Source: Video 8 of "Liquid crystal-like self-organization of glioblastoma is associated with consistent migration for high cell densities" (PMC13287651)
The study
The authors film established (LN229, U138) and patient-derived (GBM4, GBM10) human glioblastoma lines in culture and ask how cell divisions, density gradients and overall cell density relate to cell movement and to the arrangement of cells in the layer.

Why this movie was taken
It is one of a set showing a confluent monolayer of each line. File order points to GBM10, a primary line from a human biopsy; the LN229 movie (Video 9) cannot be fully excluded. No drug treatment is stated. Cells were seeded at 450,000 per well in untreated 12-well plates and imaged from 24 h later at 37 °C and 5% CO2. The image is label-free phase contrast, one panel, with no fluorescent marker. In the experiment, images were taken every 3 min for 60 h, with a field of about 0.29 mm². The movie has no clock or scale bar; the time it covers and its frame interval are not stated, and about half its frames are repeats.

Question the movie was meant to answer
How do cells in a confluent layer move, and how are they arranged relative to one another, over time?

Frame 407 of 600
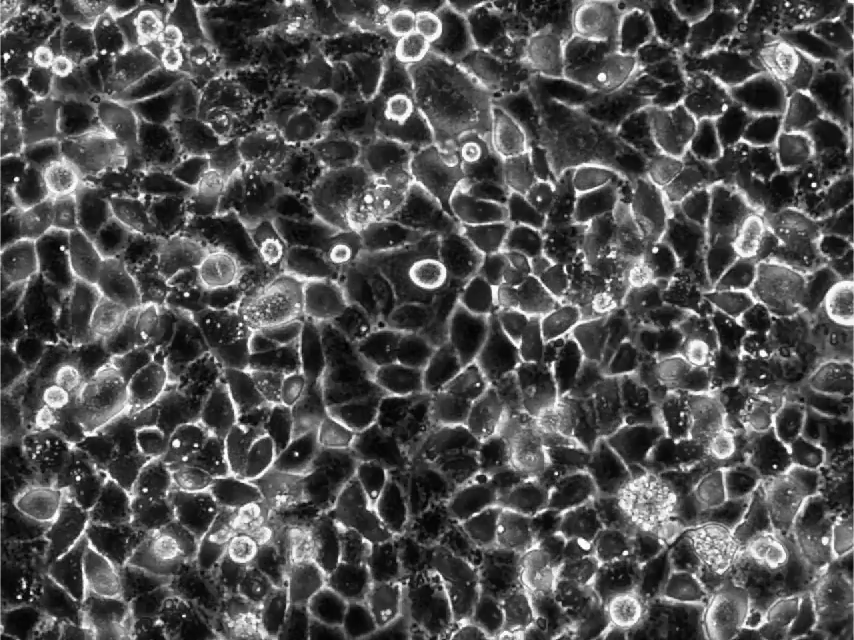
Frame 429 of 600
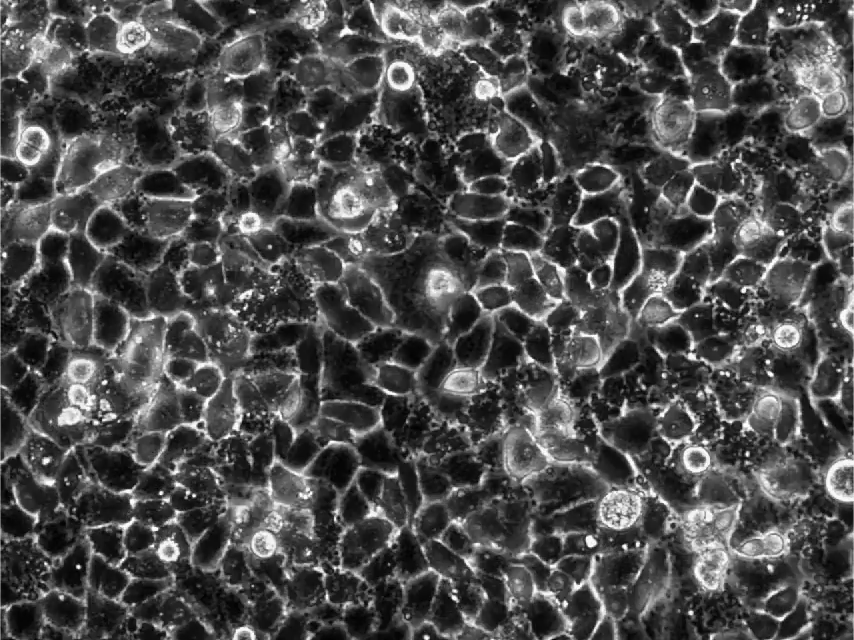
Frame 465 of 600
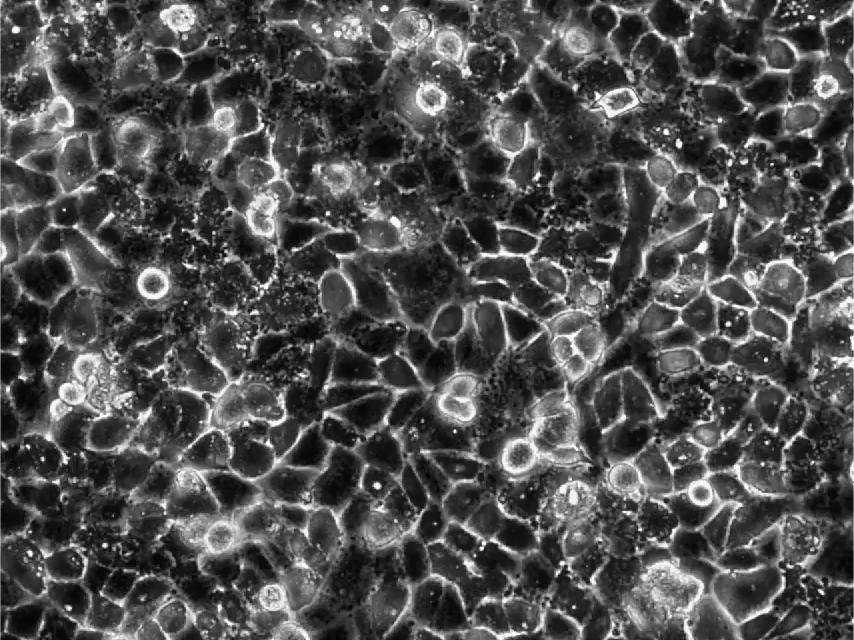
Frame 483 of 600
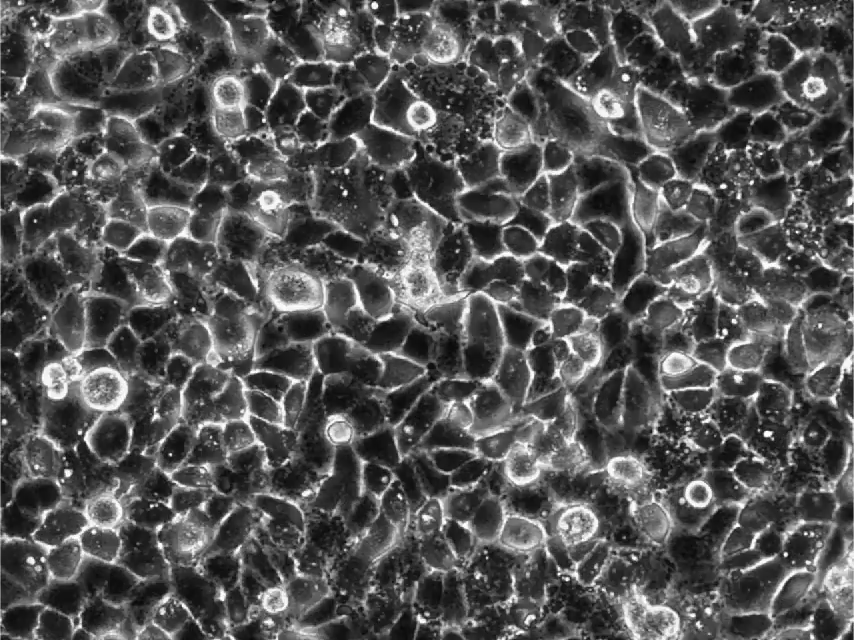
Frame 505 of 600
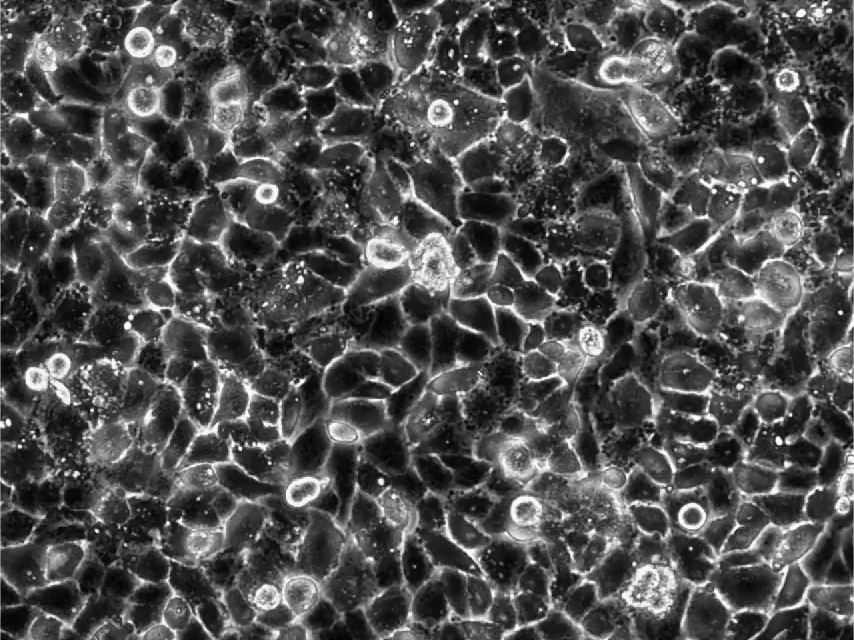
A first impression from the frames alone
A second giant cycles with a similar period of about 34 frames, raising the question of a shared clock or shared cue. Seen: this cell is domed or broadly smooth at frames 411, 445, 479, 513 and 547, and granular at 428, 462, 496 and 530. It then domes again by 569, earlier than the earlier spacing predicts, and is granular at 581. The spacing before 547 matches the upper-middle cell. Inference: two separated cells with one period could share an intrinsic time scale, be coupled through the sheet, or answer a common periodic disturbance. The early last dome argues against a strict external clock. Sheets about 17 frames apart can alias a faster rhythm, so the match needs dense sampling.

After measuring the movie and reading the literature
Two giant tumour cells rise and flatten rhythmically
In one film of a packed layer of brain tumour cells, the two unusually large cells that were followed repeatedly domed up smooth and then flattened into a dark, bubbly state about every 20-50 frames (roughly 2-5 hours if the film spans 60 h); whether they share a rhythm is untested.

What could not be tested comes first. A shared clock or coupling needs isolation of one cell, instrument logs, or many more cycles and pairs. None is available, so the cause is open.

What is seen is real. In this one movie, 2 of 2 giant cells followed alternate between a smooth dome and a flat, dark, granular state. The left-of-centre cell, viewed every third frame, domed seven times between 405 and 600, with gradual transitions. Coarse sampling did not create the cycle.

The timing is looser than 34 frames suggests. Granularity maxima of that cell are 24-36 frames apart, mean 29.6, shortening at the end. The reader's early last dome belongs to that shortening. The upper-middle giant cycles from about frame 69, with mean spacing near 38 frames before 370 and about 31 afterwards. The ranges overlap; there is no one fixed period. Hours are inferred: 600 frames over 60 h gives 6 min per frame, which the 8-12 frames of one rounded mitosis fits better than 3 min.

Late on, the two are nearly in step: granularity correlation 0.63 in frames 395-600, above every circular shift. But this is one pair and about seven cycles, in a window chosen after looking. Brightness correlation is unremarkable before 500 (0.21 and 0.28), and the upper cell is overlain by rounded cells near 500-530.

A common cue is not well supported but is not closed. Neither giant follows the sheet's granularity (r 0.15 and 0.08), and one cycled long before the other did clearly. Against this, global brightness has a spectral peak at 33.3 frames, sheet granularity recurs weakly near 45 frames, and the upper cell's correlation map has a slightly wide upper tail.

The simplest account is that each giant switches by itself, with late alignment by chance. Contractility, volume control and the nature of the granules are inference. A third site with smaller cells may behave alike and was not tracked, so nothing is claimed about giants as a class.

In LN229 and U138, one site each was inspected and neither showed the cycle, but the automatic score fires more often there than here, so absence is not shown.

The parts of the source paper read do not mention this; Figs 2-5 were not opened as images. Keyword searches found no match, but no literature paper was opened, so novelty is weakly tested.

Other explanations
(1) Common cue (incubator, medium, focus), about 0.13. For: late near-synchrony; global brightness spectral peak at 33.3 frames; sheet granular fraction has a weak recurrence near lag 45 (r 0.27, after a trough of -0.48, partly expected from detrending); A's correlation map has a somewhat wider upper tail than its time-reversed control (99th percentile 0.55 against 0.43 in 395-600; 0.48 against 0.38 in 60-350). Against: neither giant tracks the sheet, B's map equals its reversed control (SD 0.204 against 0.194), and A cycled for 300 frames before B did clearly. A cue affecting only some cells is not excluded.
(2) Coupling of the two giants, about 0.12. For: A maxima 399, 429, 529, 559, 588 against B 401, 428, 532, 559, 584; mean nearest offset 3.6 frames against about 12 at a half-cycle shift (with a hand-edited A list). Against: about seven cycles and one pair; few independent shifts; window chosen after seeing traces; brightness r only 0.21 in 310-395 and 0.28 in 395-500, neither above chance (0.29 and 0.15 of shifts as high); A 482 and 502 do not match B one to one.
(3) Pushing by neighbours, divisions or overlying cells, about 0.05. Rounded cells cross A after 500, but A cycled regularly earlier.
(4) Alias or artefact for B's shape change, about 0.02: excluded by dense frames. The remainder is unassigned.

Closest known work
No literature paper was opened; only titles and abstract openings were seen in search listings, so no nearest paper has been verified. Nearest leads: PMC13244296 (not opened), MDCK apical flatness with MLCK morphodynamics and asynchronous Ca2+ oscillations: single-cell dynamics in a confluent layer, but normal epithelium. PMC4807848 (not opened), excess surface in bleb-like protrusions when spread cells round: links texture to shape, but as a transition, not a cycle. PMC7380942 (not opened), Rac1/RhoA periodic waves: edge protrusion in migrating cells. PMC9865596 (not opened), multinucleated giant cells in irradiated glioblastoma lines: giant cells, not a shape rhythm. From memory, untested: hour-scale area or volume fluctuation in MDCK layers. What may be left as new is only repeated dome/granular alternation in giant glioblastoma cells.

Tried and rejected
Global brightness as driver: not tracked by B, but its 33.3-frame spectral peak is left unexplained. Frame shifts: none. Repeated frames: none decoded. Sheet-wide cue by correlation map and granular fraction: not supported, with the caveats listed under rivals. Brightness-autocorrelation scan as proof of specificity: rejected, because sites persisting 6 or more windows number 4 in the main movie, 14 in LN229 and 12 in U138. A third main-movie site near (728, 590-632), persistent for 13 windows, shows smooth and granular looks in turn in the a check montage in smaller cells; it was not tracked, so it is unclear whether it is one cell. If it is, the behaviour is not confined to giants, and it was smooth at frame 401 when A and B were granular, which speaks against a common cue.

